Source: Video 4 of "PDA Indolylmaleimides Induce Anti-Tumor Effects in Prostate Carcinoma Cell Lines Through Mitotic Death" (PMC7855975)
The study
The authors compare two synthetic indolylmaleimide compounds, PDA-66 and PDA-377, on two human prostate carcinoma cell lines (PC-3 and LNCaP) and one canine line (CT1258), using live imaging, stained slides, proliferation and cell death assays, and RNA sequencing.

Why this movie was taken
It is one of a set of time-lapse movies of the cell lines with either compound or with the solvent DMSO as control. From the file order it is most likely PC-3 cells with 5 µM PDA-377, but no label in the frames gives the cell line, compound or dose. A longer supplementary list would instead make number 4 PC-3 cells with 1 µM PDA-66. Cells were seeded at 10,000 per well in a 96-well plate, and compound was added after 24 h. Single panel, greyscale transmitted light, no fluorescent marker. One image every 15 min for 72 h; the clock at top right reads days:hours:minutes:seconds at the end. Scale bar 250 µm.

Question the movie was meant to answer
How do the number, shape and behaviour of the cells compare over three days under this treatment?

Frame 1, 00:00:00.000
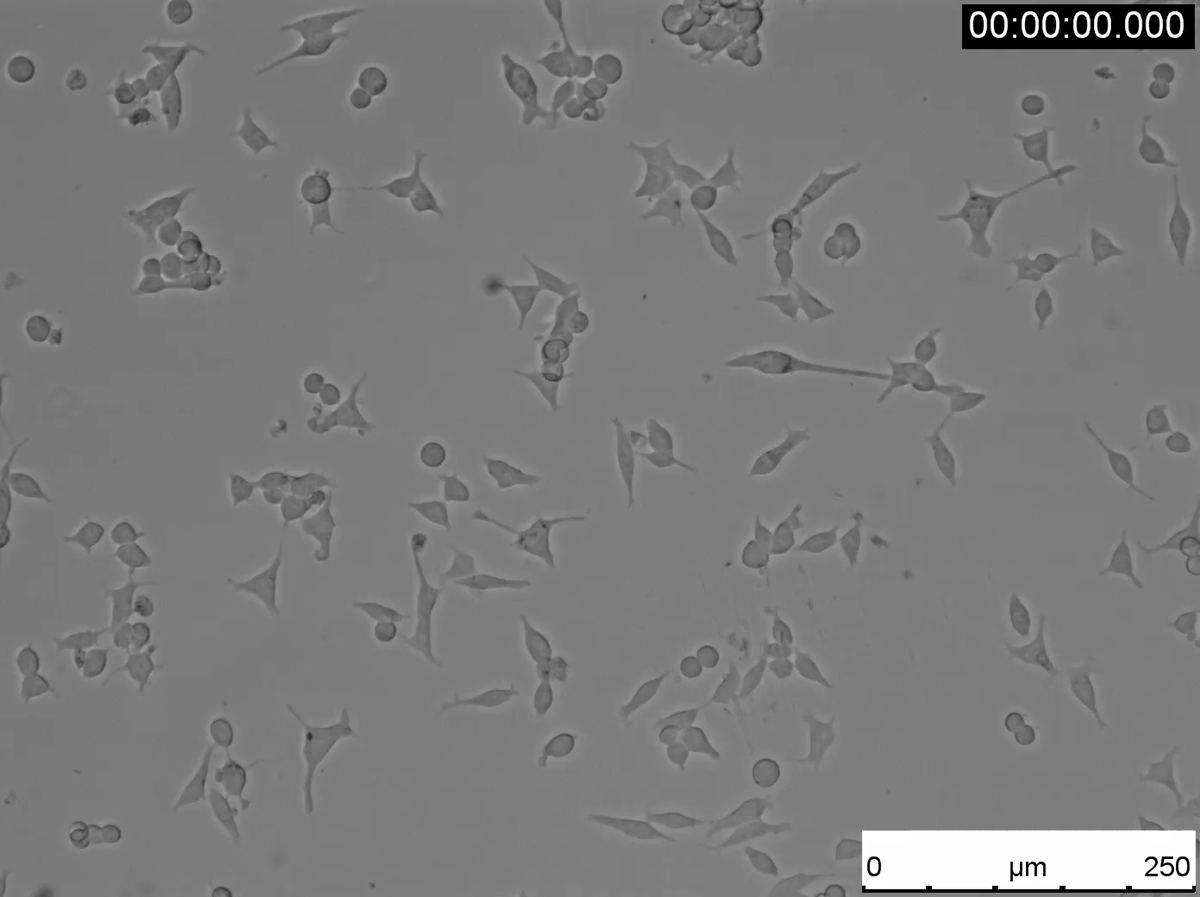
These are prostate carcinoma cells growing as a sparse layer attached to plastic about a day after seeding. The line is not labelled: their round cells are mostly 16 to 19 µm across and their bodies compact, unlike the larger, flatter cells of the study's first three movies, so LNCaP may fit better than PC-3. Such cells flatten by gripping the substrate through integrin adhesions, while actin pushes out protrusions and microtubules support long extensions. To divide, a cell loosens its adhesions, rounds up, builds a microtubule spindle and splits, and the daughters then spread again.

These indolylmaleimides are analogues of a GSK-3 inhibitor, and in other work PDA-66 depolymerised tubulin (PMC5085236). A compound acting that way should show up mainly as cells that round up and cannot finish division, then die or exit mitosis abnormally. Whether this culture does so is what the three days will test.

For now, most cells look viable and well attached: they are spindle-shaped, triangular or multipolar, and a few send long thin processes to neighbours. Others sit in small clusters, with wide empty areas left for growth. Scattered smooth round cells, single or paired, could be in mitosis, newly divided, or not yet spread, and one frame cannot separate these. A few small, granular, shrunken bodies are probably cells that died around plating. This mixture is the baseline, and rounding alone is not yet evidence of a drug effect.

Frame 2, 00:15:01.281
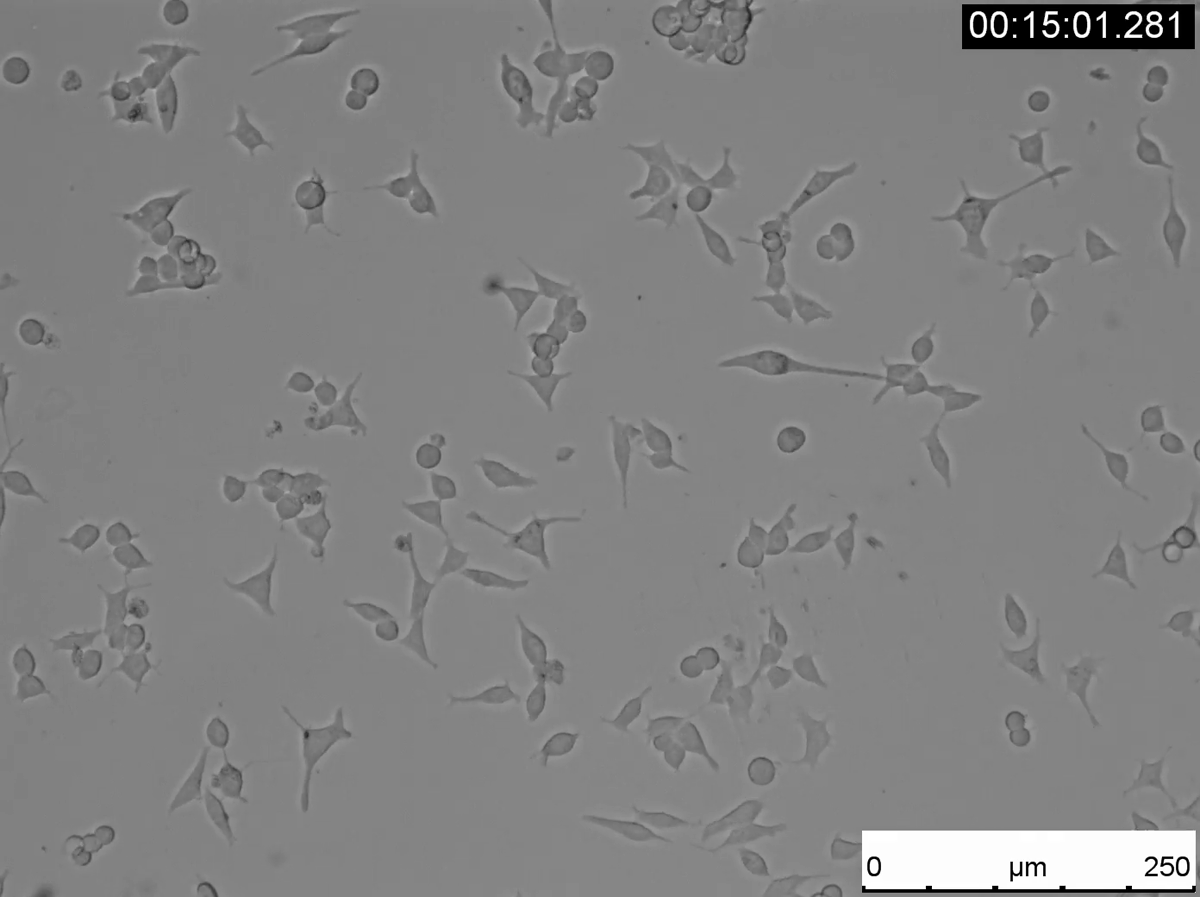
The layer is still adhering and remodelling normally after 15 min, and one cell has given up its attachment. A spindle-shaped cell that stood alone in the open central area is gone, and a smooth, single round cell now sits almost where it was. The likeliest reading is mitotic entry, in which the cell dismantles its focal adhesions and a contracting actomyosin cortex rounds it up. Its smooth outline without blebs argues against apoptosis, but detachment remains possible until it divides, respreads or dies.

Other cells do the reverse: a small round pair at left has become slightly angular, probably starting to spread. A long cell body nearer the centre has narrowed at its middle into what look like two attached cells, either late-separating daughters or overlapping neighbours. One thin intercellular process is no longer visible, probably retracted. Such turnover is expected in untreated cultures, so none of this yet indicates a drug effect.

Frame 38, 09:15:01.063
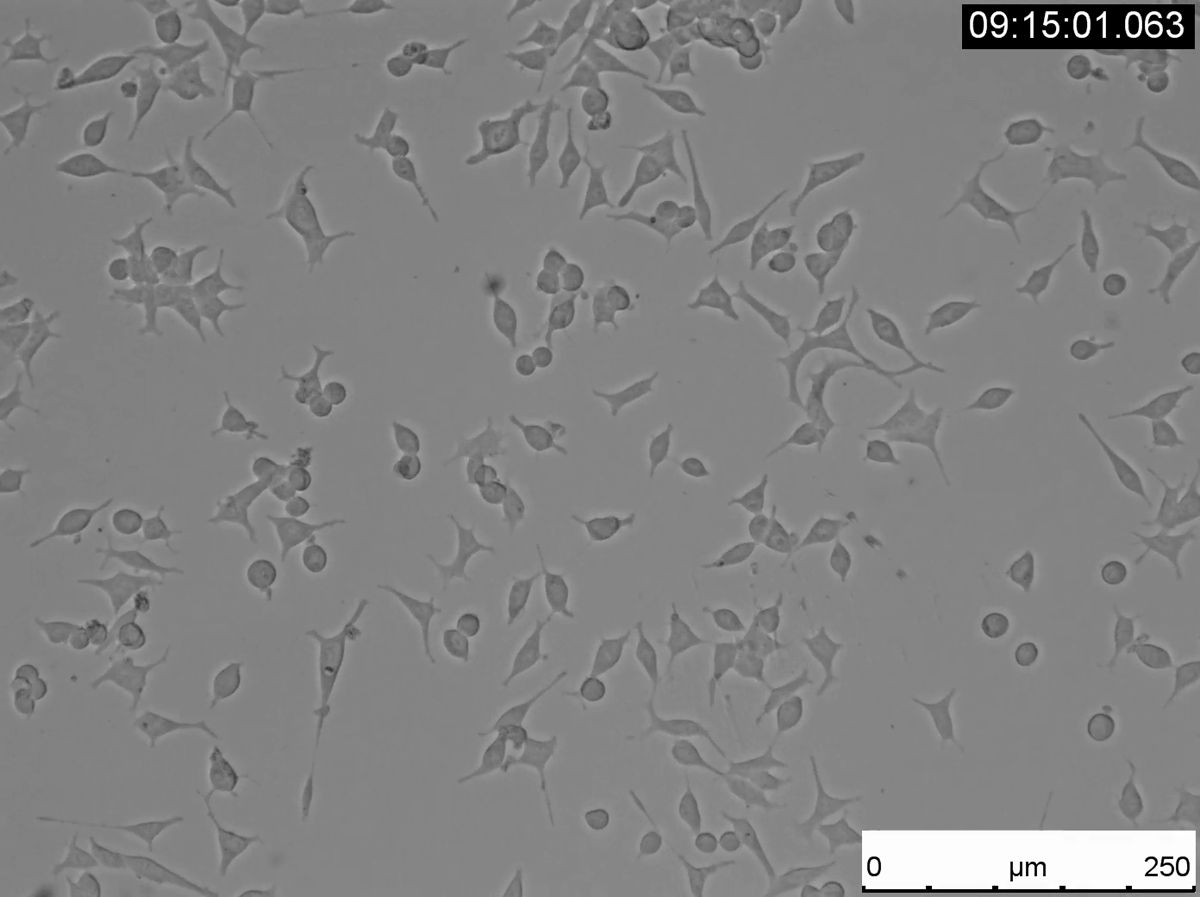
The population is dividing and spreading, with no general block in mitosis over these nine hours. In the centre-left area, a spread cell rounds up and a small round pair takes its place within about three hours. A second round cell nearby also gives way to a pair, so at least some cells probably build a working spindle and complete cytokinesis. The layer looks somewhat fuller, and the clump of round cells at upper left has flattened into star-shaped cells as adhesions form.

The cytoskeleton also still works. The long cell right of centre drew its body in toward its neighbours by 1 h 45 min, while a Y-shaped cell at lower left stretched a process to great length, probably because its far tip stayed anchored.

A few cells depart from this pattern. One stays round over a spread cell for about six hours, then appears as an elongated body without clear daughters. Another at right seems round for over four hours. Mitotic delay with slippage, late attachment or cell-in-cell contact could explain these, so a drug effect remains unproven.

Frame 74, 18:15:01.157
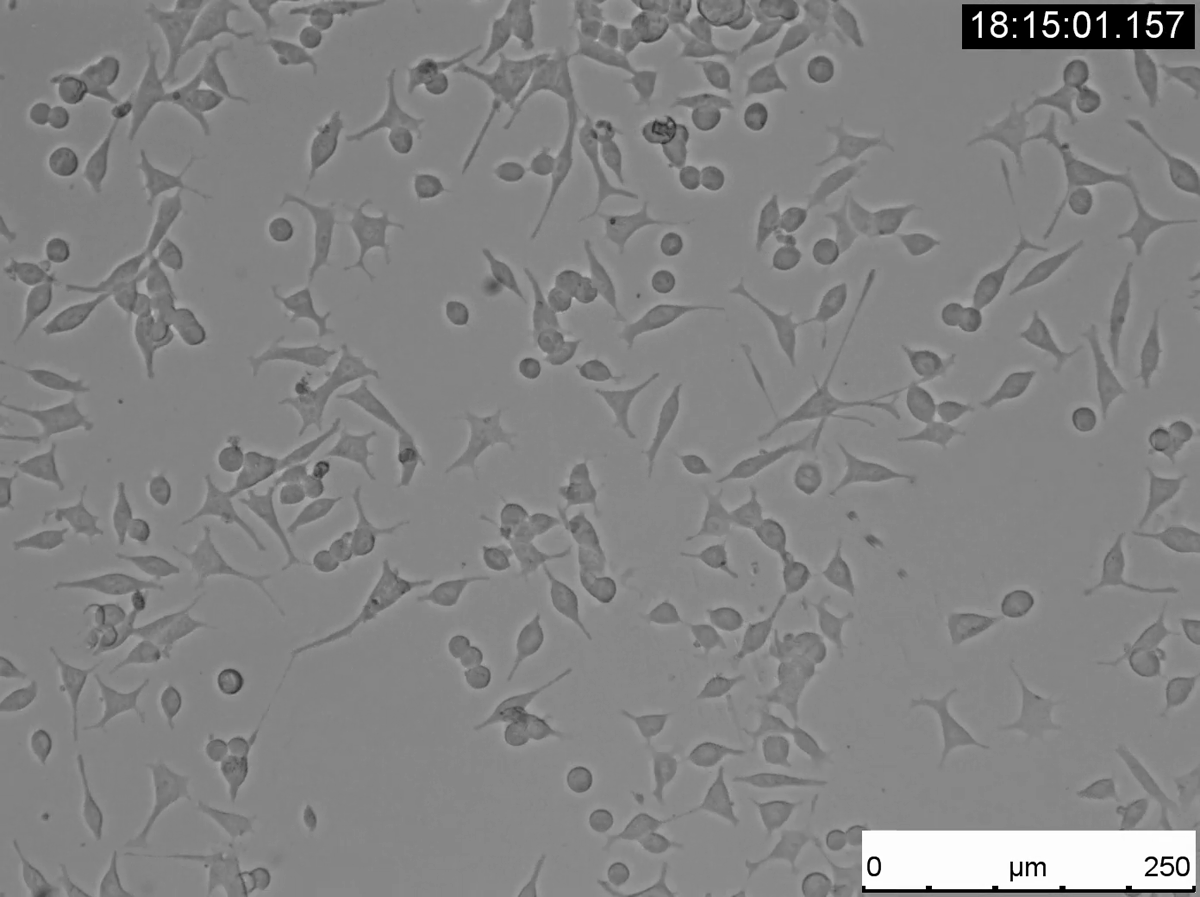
The population keeps growing, and one cell I suspected of mitotic delay now divides at normal speed. The cell that lay round over a spread neighbour for six hours rounds again at 11 h 45 min, and by 12 h 30 min a second round cell has appeared beside it. One of the two settles over the neighbour, and three cells lie there by 17 h 30 min. Its earlier rounding was therefore probably slow attachment. The pair from the last note had also respread by 13 h 45 min.

The Y-shaped cell at lower left loses its long process by breakage, not by letting go. The tip stays anchored while the shaft thins from about 11 h 15 min and parts by 12 h 15 min, leaving a small spindle-shaped fragment that persists to the end of the interval. The cell then extends in a new direction. Strong grip at the tip, with the body pulling away, would explain this.

Two cells fare worse. One in the upper centre is dark, granular and ragged from about 12 h and does not recover, so it is probably dying. A round cell at right, round since 5 h 15 min, respreads undivided at about 17 h 45 min. Twelve hours of rounding without daughters suits weak adhesion or, less certainly, slippage from mitosis.

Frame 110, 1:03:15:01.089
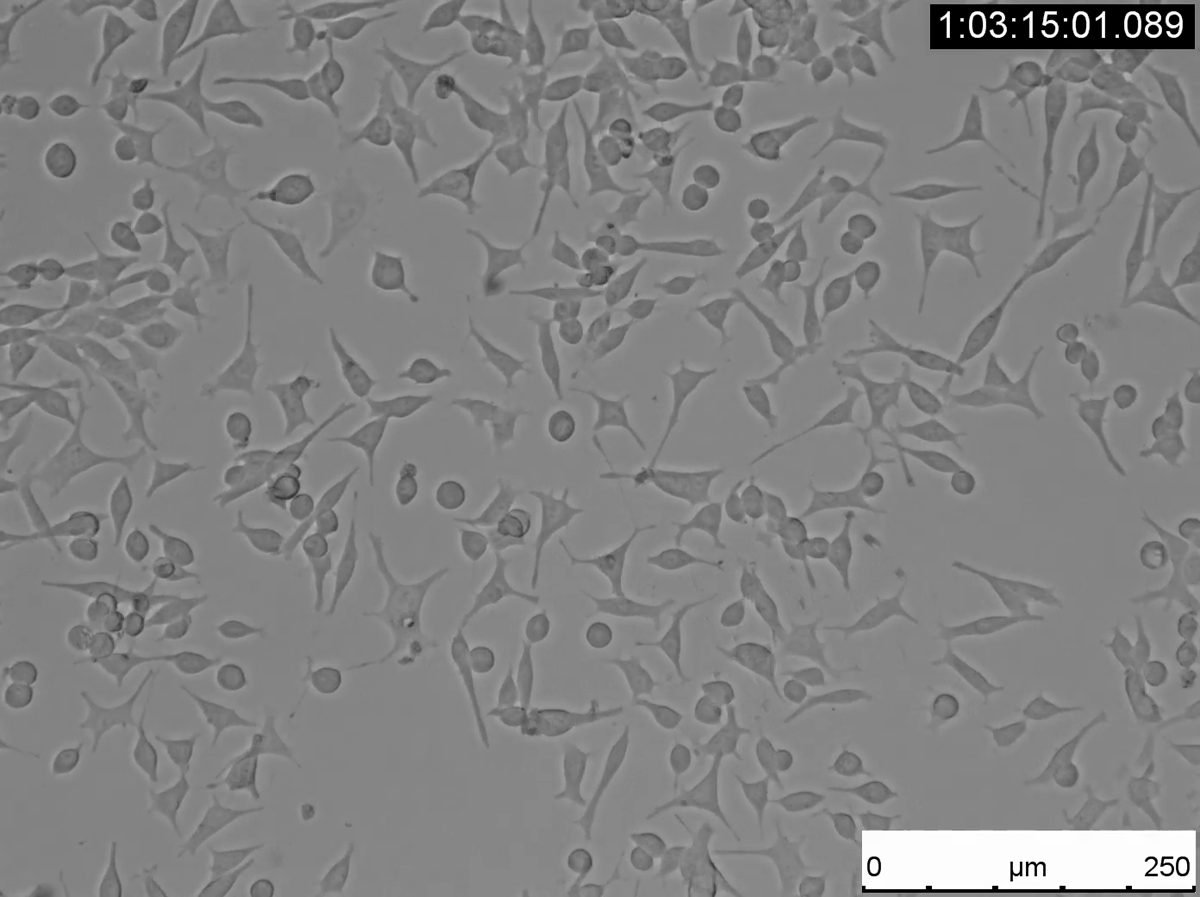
The population is still expanding after about 27 h. The layer is fuller, most cells remain spread and motile, and the left side now holds a crowded sheet of overlapping cells. Broad mitotic arrest or mass death still does not fit.

Near the upper centre, long rounding and true mitosis now separate clearly. Two neighbouring cells stay round until about 1 d 1 h, then one tapers and respreads without dividing, which suits weak adhesion. The flat triangular cell touching the other abruptly rounds at 1 d 1 h, leaving scraps of its processes on the plastic, and is two cells by 1 d 1 h 30 min to 1 h 45 min. These daughters taper within a further 15 min. So a mitosis here takes about half an hour, and cells that lie round for hours are mostly doing something else. A round pair just above stays paired and round throughout, again probably poor attachment.

Adhesion and actin also turn over: a star-shaped cell left of centre thins, then draws in to a thicker triangle, while the former Y-shaped cell spreads broadly. The dark, granular cell is no longer recognisable as one compact body, probably because it fragmented, which supports death. Without a matched control, none of this can be assigned to the drug.

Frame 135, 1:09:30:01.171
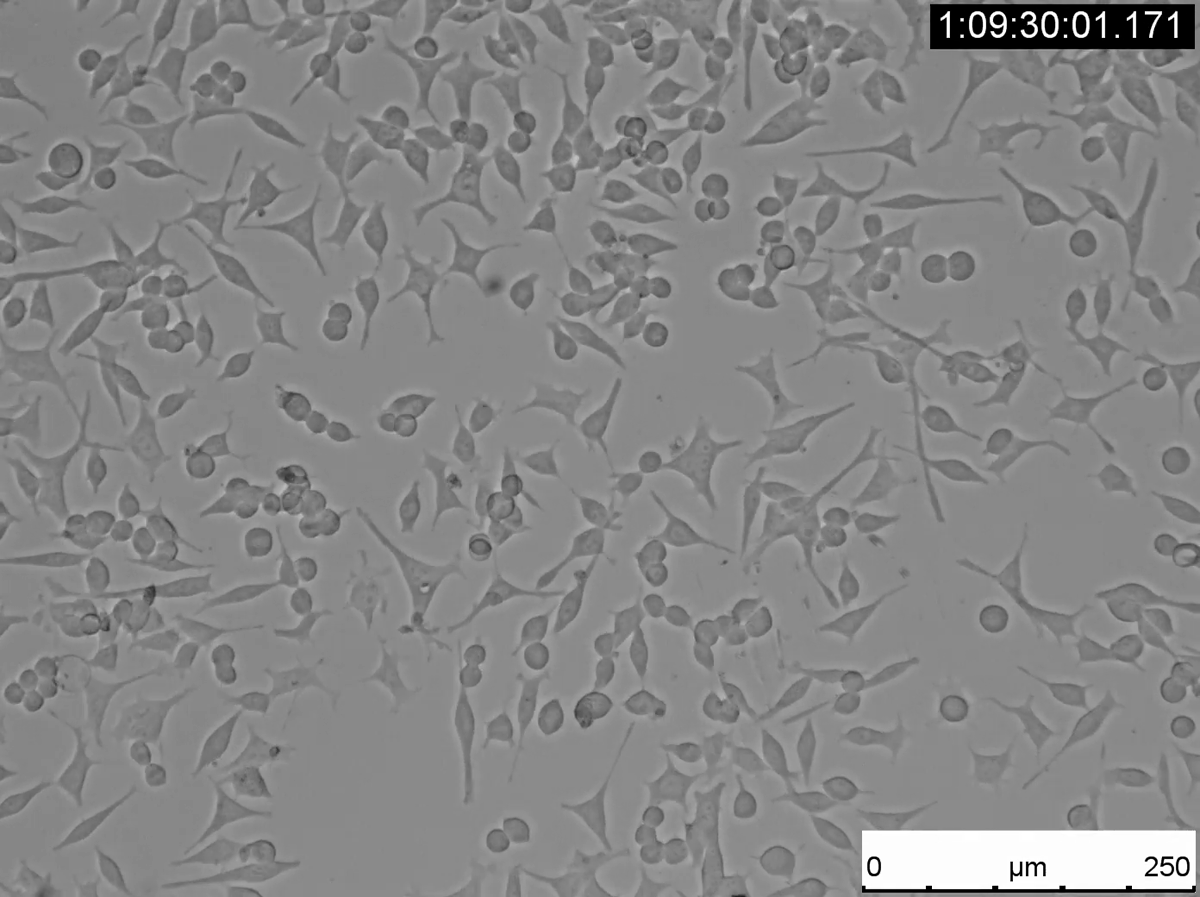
The population is still cycling, and several cells complete mitosis quickly over these six hours. Near the centre one round cell splits at 1 d 3 h 45 min and its daughters taper within about 45 min. Another nearby splits at 4 h 45 min, but its daughters are still round nearly two hours later, so respreading speed varies. A blocky, tailed cell above and to the left rounds by 7 h, is a pair by 8 h and two tapered cells by 8 h 30 min. A neighbour rounds at 6 h 30 min, shows a dark bar across its middle at 7 h, probably the metaphase plate, and is two cells by 7 h 30 min. These cells build a spindle, satisfy the checkpoint and finish in about an hour.

Others do not follow. A round cell near the upper left edge stays put throughout, becoming slightly larger with an internal ring, and another at lower right also stays round without dividing. Mitotic arrest or failed attachment could explain both; the ring suggests a vacuole or an engulfed neighbour.

Small round cells gather more often in pairs, chains and groups of four. One quartet near the centre forms as spread neighbours round up around a ringed cell, which argues against multipolar division there. A general block in mitosis does not fit.

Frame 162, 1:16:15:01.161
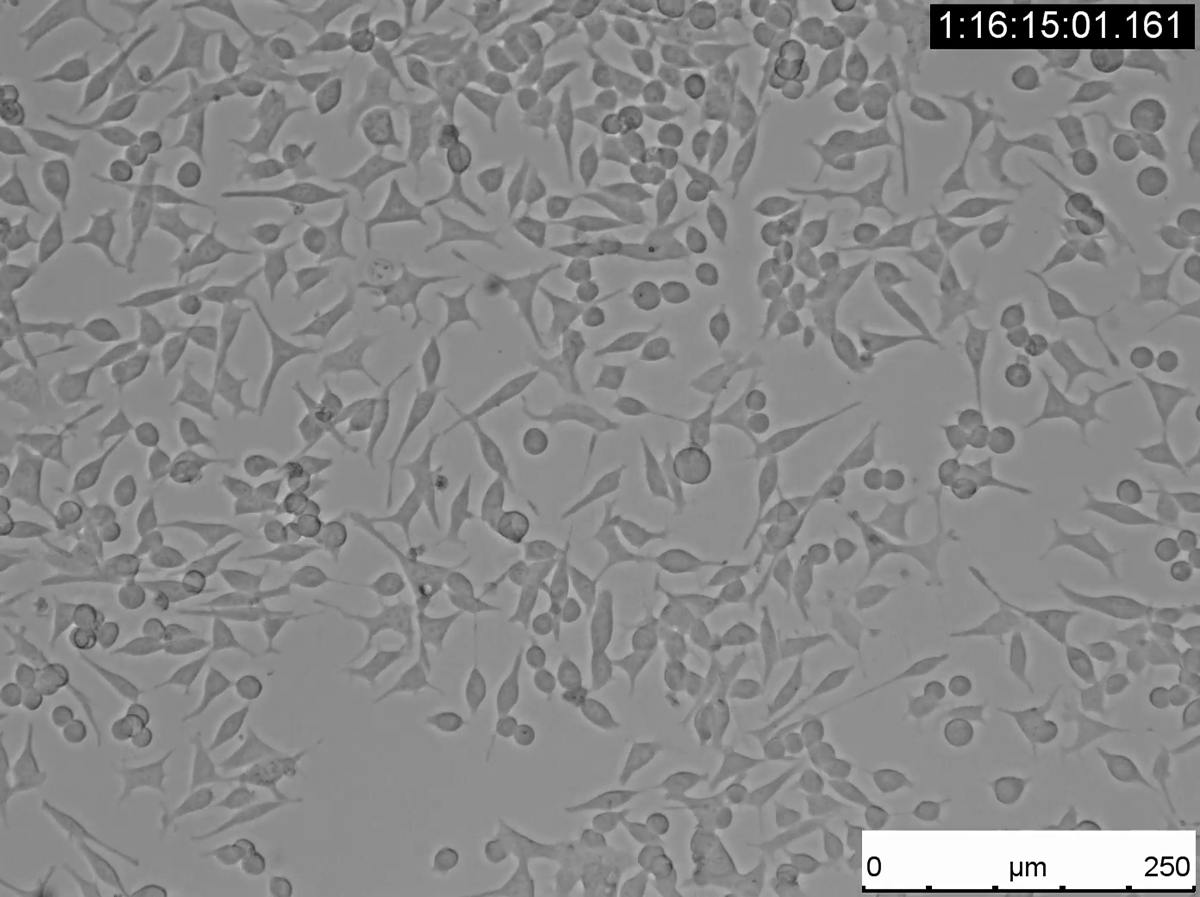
The population keeps growing, and the layer fills further, but one cell now shows a clearer sign of disturbed division. A large star-shaped cell just right of centre rounds up between 12 h 15 min and 12 h 45 min, then stays round and undivided for at least three hours. At about 28 µm, one and a half times the usual round-cell diameter, it holds roughly three times the volume. The likeliest reading is a polyploid or multinucleate cell, born of an earlier failed division or fusion, now delayed in mitosis as many chromosomes or extra centrosomes slow spindle assembly. Aneuploid carcinoma lines probably make some giant cells without any drug, so this is suggestive only.

The ringed round cell near the upper left edge, round since before the last interval, probably divides at last. Two cells of about three-quarters its diameter replace it at 11 h 15 min, as expected for equal daughters, though a neighbour lying beneath blurs the count.

Left of the upper centre, a cell fills with vacuoles and rounds from 13 h 15 min, swells and pales by 15 h, and leaves a faint spotted body. That fits membrane failure and lytic death better than apoptotic shrinkage.

Elsewhere, a lone round cell at lower right becomes a pair at 11 h, so division still succeeds in others.

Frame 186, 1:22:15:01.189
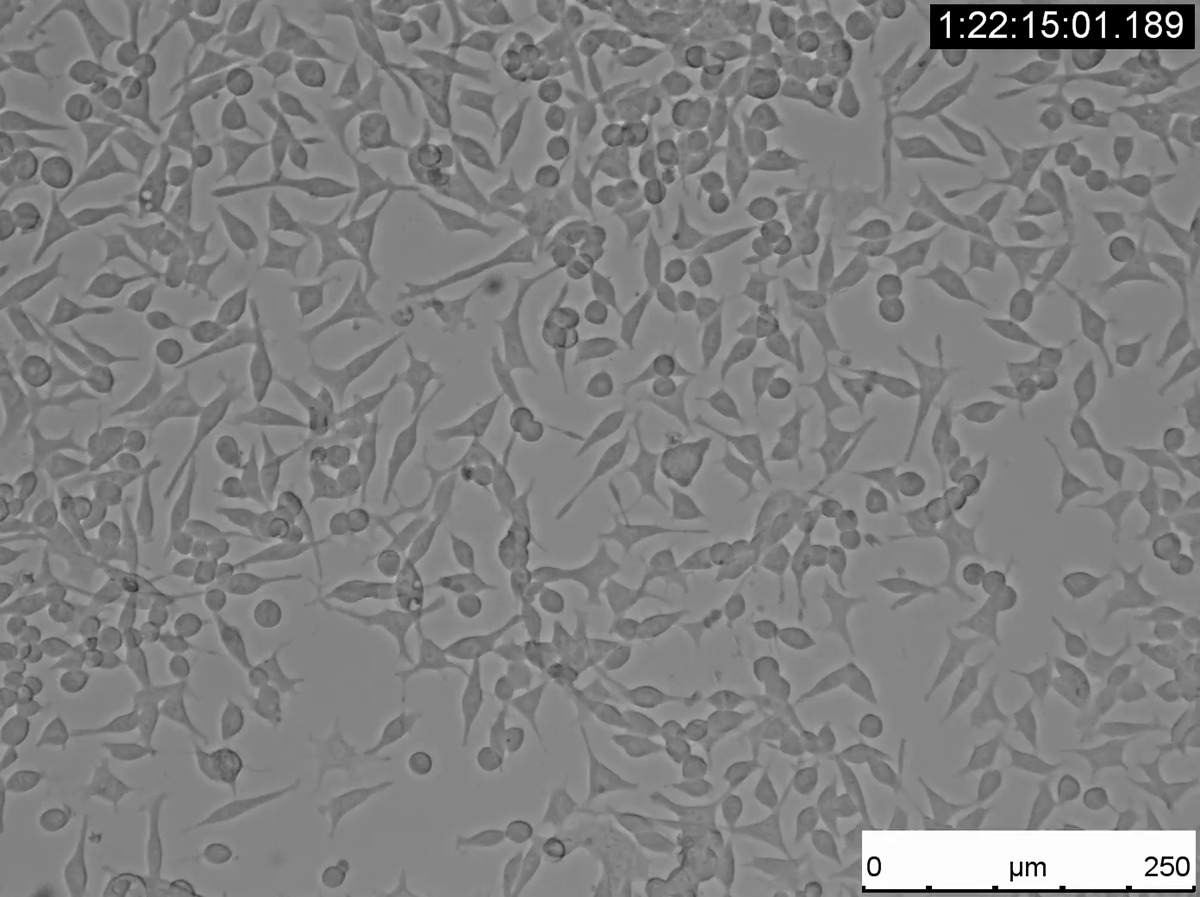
The population keeps filling the dish, and the giant cell right of centre now tries to divide and fails. At 17 h it pinches into about three rounded lobes, and 15 min later it is one smooth oval again, flattening into a single broad, angular body by 18 h 15 min. Furrowing in several places, as several spindle poles would direct, followed by collapse of the furrows, explains this best, so it probably reached anaphase after some four hours but failed cytokinesis and remained polyploid. Brief blebbing is a weaker alternative.

An oval cell near the upper left edge rounds at 17 h, partly respreads between 19 h 15 min and 20 h, and is round again by about 20 h 15 min without dividing. That stop-and-start suits weak adhesion better than one long spindle-checkpoint delay.

At left, a clump of round cells around dark debris holds about four small round cells by 20 h. One of its round cells splits in two at about 19 h 30 min beside others already there, so an ordinary division fits better than a multipolar one.

The pale spotted body shrinks into a granular remnant, favouring lytic death over respreading. Without a matched control, these could still be background errors of an aneuploid line.

